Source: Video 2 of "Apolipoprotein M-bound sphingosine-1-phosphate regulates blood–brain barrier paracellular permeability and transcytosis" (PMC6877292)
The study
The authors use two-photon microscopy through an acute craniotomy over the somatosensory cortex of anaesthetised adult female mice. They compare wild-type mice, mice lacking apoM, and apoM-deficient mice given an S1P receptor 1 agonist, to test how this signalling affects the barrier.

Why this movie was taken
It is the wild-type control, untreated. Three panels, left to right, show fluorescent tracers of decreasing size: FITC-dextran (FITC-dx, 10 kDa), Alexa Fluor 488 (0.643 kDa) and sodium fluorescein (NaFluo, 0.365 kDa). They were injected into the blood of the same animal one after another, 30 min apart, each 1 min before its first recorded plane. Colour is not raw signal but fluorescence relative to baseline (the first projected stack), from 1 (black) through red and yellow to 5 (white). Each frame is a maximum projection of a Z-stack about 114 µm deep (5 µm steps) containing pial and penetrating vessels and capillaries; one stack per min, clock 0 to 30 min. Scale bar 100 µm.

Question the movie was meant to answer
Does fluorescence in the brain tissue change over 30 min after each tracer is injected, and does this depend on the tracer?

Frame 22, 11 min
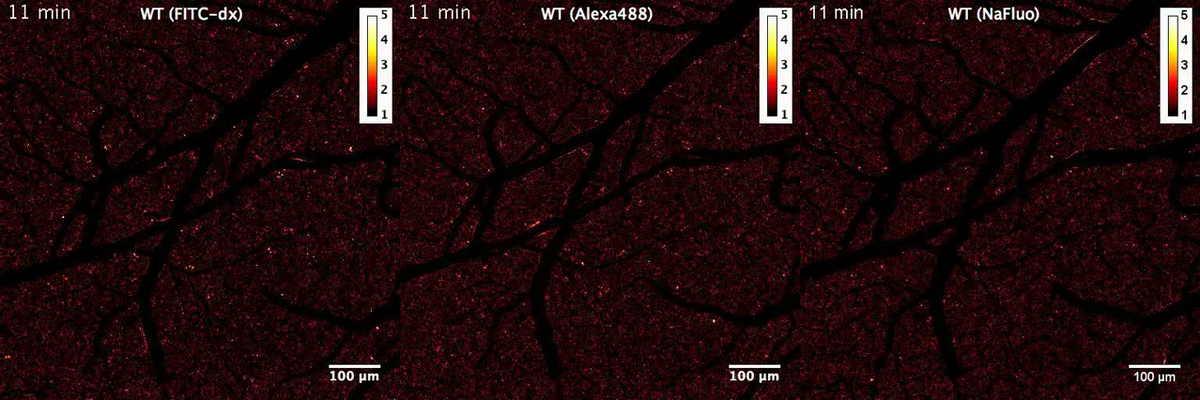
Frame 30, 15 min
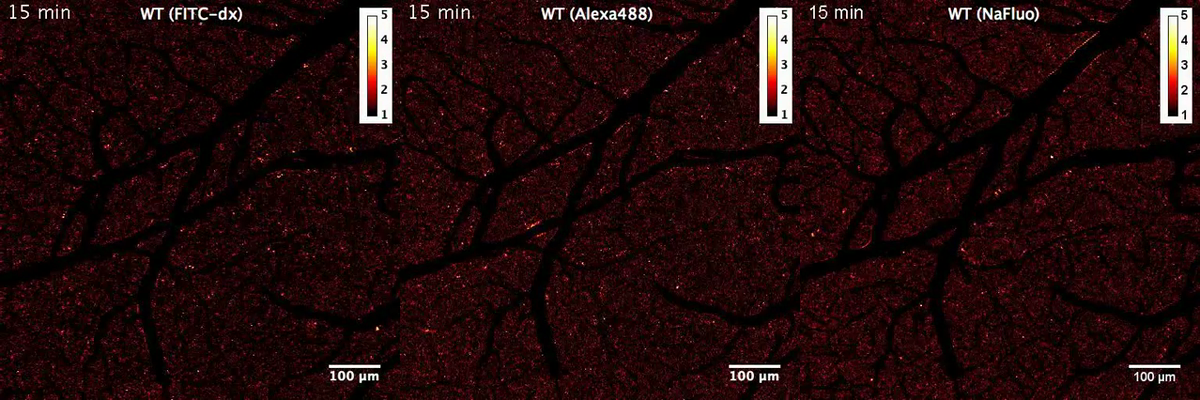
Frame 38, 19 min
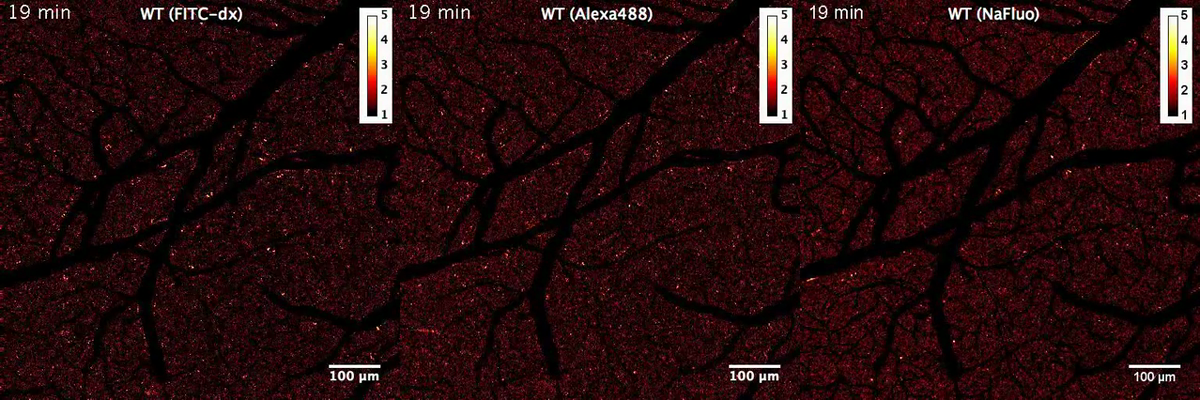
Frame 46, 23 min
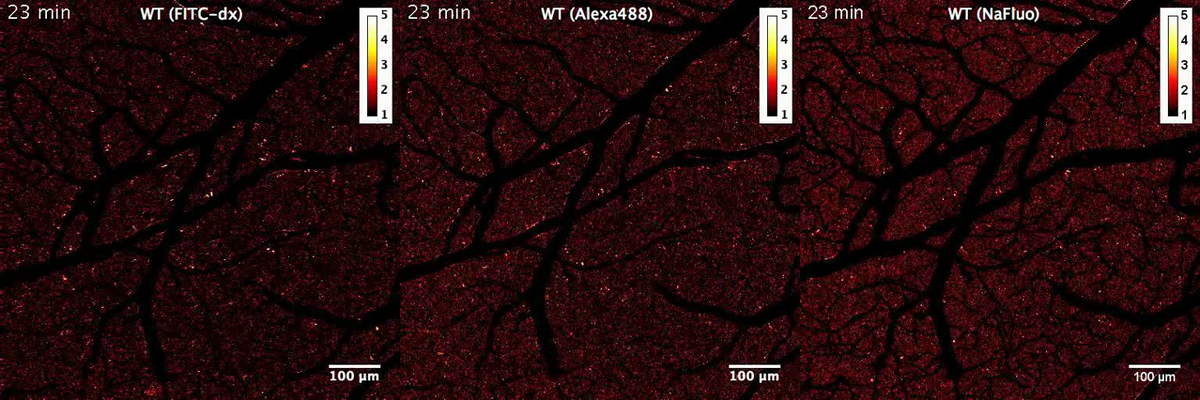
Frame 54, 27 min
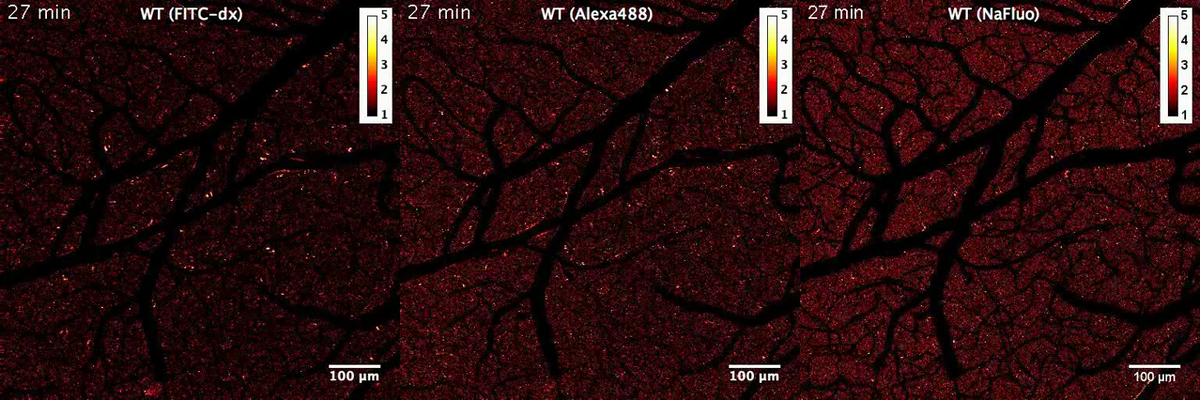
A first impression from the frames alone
NaFluo tissue signal starts to rise late and keeps climbing long after the vessels have darkened. Frames: the vessel tree is at or below baseline by 1 to 3 min, but tissue is nearly flat until about 11 min. It then climbs, most obviously from 19 to 29 min. Established knowledge: passive entry follows the plasma-tissue gradient, so it should be fastest early and slow as plasma clears. Inference: a late, unslowed rise suggests either early masking (clipping at 1, falling out-of-focus vessel light, maximum-projection noise) or a real late source. Candidates for a late source are dye arriving through cerebrospinal fluid, a barrier drifting open under anaesthesia, craniotomy and repeated two-photon scanning, or a fluorescent fluorescein metabolite. If the last is real, part of the wild-type rise is not baseline permeability.

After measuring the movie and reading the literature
Late dye rise: slow start already plotted
In this control mouse a small dye seems to enter the brain only after about 10 minutes and then keeps brightening, but the paper's own seven-mouse curve shows a slow start of a few minutes followed by a nearly straight rise, so a true 10-minute delay is not general and its cause in this animal is not established.

A small dye that leaks passively from blood should enter brain fastest while its blood level is highest. In this wild-type movie sodium fluorescein appears to do the opposite: vessels darken within 2 min, tissue stays flat to about 11 min, then brightens increasingly fast.

I could not run the decisive test, single-plane raw curves, and the one local test of vessel-light masking failed. If fading vessels hid early entry, the 4-7 min fall should be steepest beside them; it was not, in any of the three tracers.

The pattern itself is real in the pixels. Tissue rises from 19 to 29 min in 93 of 93 blocks of this one animal, while FITC-dextran declines. Among four normal-barrier fluorescein recordings, two start late (this one and Video 4, both after earlier tracers), one does not (Video 1 wild type, fluorescein alone) and one is irregular. Both knockout recordings, one of them sequential, start early, so earlier tracers alone do not impose a delay.

Part of the early picture is processing. In 12 of 12 panels the first stacks behave as part of their own baseline, which darkens minutes 0-2 and makes a jump soon after. The correlation test for this is weaker than simulated and fails in some panels. It does not explain the flat 4-11 min.

The paper's raw wild-type group curve, seven mice, argues against a general 10 min lag. It steps up at injection by about half the later rise, then climbs from the first minutes. It does begin slowly: Figure 1f is nearly flat for about 4 min, and the example trace for 1-3 points. So a brief slow start and an unslowed rise are already plotted, and the text notes no saturation.

Why the rise does not slow is untested. Constant permeability driven by plasma fits poorly; adding vessel light helps, but the free fit wants more than the measured step, and a straight line does better. A barrier whose influx rises 1.6 to 2.4-fold fits slightly better than a line, with more parameters and hand-read points. I give this 10%. Cerebrospinal-fluid entry lacks consistent spatial support; a metabolite, efflux and plasma binding were not tested.

Verdict: observation confirmed; the 10 min delay is not general and its cause in this animal is open; the slow start and sustained rise are in the source paper. The reader's list of masking or late source remains partly supported: neither has been demonstrated.

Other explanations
Barrier slowly opening during the recording: about 10% as a real contribution. For: a rising influx coefficient (1.6 to 2.4-fold) fits the raw curve at rmse 1.55-1.9, against 2.2-5.7 for constant influx with or without vessel light; mean pressure falls across the session in all groups. Against: extra parameter, hand-read data, no better than a straight line by much (1.8); FITC-dextran flat; Video 1 wild type rises at constant rate.
Dye from pial or cerebrospinal fluid: about 5%. For: relative rise is larger near large vessels in Video 2 (0.94 against 0.81, ignoring a 410-pixel far bin at 0.69) and Video 1 wild type (1.03 against 0.53-0.60). Against: reversed in Video 4 (1.08 to 2.01); quadrants in Video 2 rise together, though the lower right is later and weaker.
Fluorescent metabolite: about 3%, untested; no evidence found.
Saturating efflux or changing plasma binding: about 5%, untested. Efflux of fluorescein is reported in slices.
Earlier-tracer residue: for, late onset in 2 of 2 sequential and 0 of 2 clear NaFluo-only normal-barrier panels; against, the knockout sequential panel has no delay (1 of 1), and different animals are compared. It cannot explain the late rise.
Focus or motion: may produce bumps and the diffuse 4-7 min fall; does not explain a sustained NaFluo-only rise.

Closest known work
Nearest: PMC6877292 (opened), the source, which plots the slow start and unsaturated near-linear rise and uses area under the curve only. Left as new: the count of late onset (2 of 4 normal-barrier panels), the movie's multi-stack baseline, and that simple constant influx fits the raw curve poorly.
PMC13661524 (opened by keyword): same assay in wild-type and Huntington mice; gradual NaFluo accumulation over 30 min, average projection, separate depth volumes, blood normalisation. Curve shapes not inspected.
PMC11513102 (opened by keyword): fluorescein efflux in brain slices; cites in vivo work suggesting entry balanced by efflux. No late rise.
PMC11621172 (opened by keyword): rat sucrose study; discusses confounds of fluorescein brain levels such as plasma free fraction.
PMC12543165 (opened by keyword): two-photon leakage traces with Patlak analysis in disease models; warns that intensity is not always linear with tracer.
PMC13471617 (opened by keyword): tracer permeability in neonatal striatum slices; different question.

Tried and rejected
Local vessel light as cause of the 4-7 min fall: distance test did not support it. Pixel clipping plus noise: no plateau in simulation. Cerebrospinal-fluid front: inconsistent across three panels. Plasma-integral influx alone: rmse 5.7 px. F/F0 fits could not separate linear (0.0092) from influx plus vessel light (0.0087). Literature searches found no metabolite or late in vivo rise. Changed from my first draft: 'mostly a display artefact' is withdrawn, because the multi-stack baseline covers only minutes 0-3 and the vessel-light test failed.

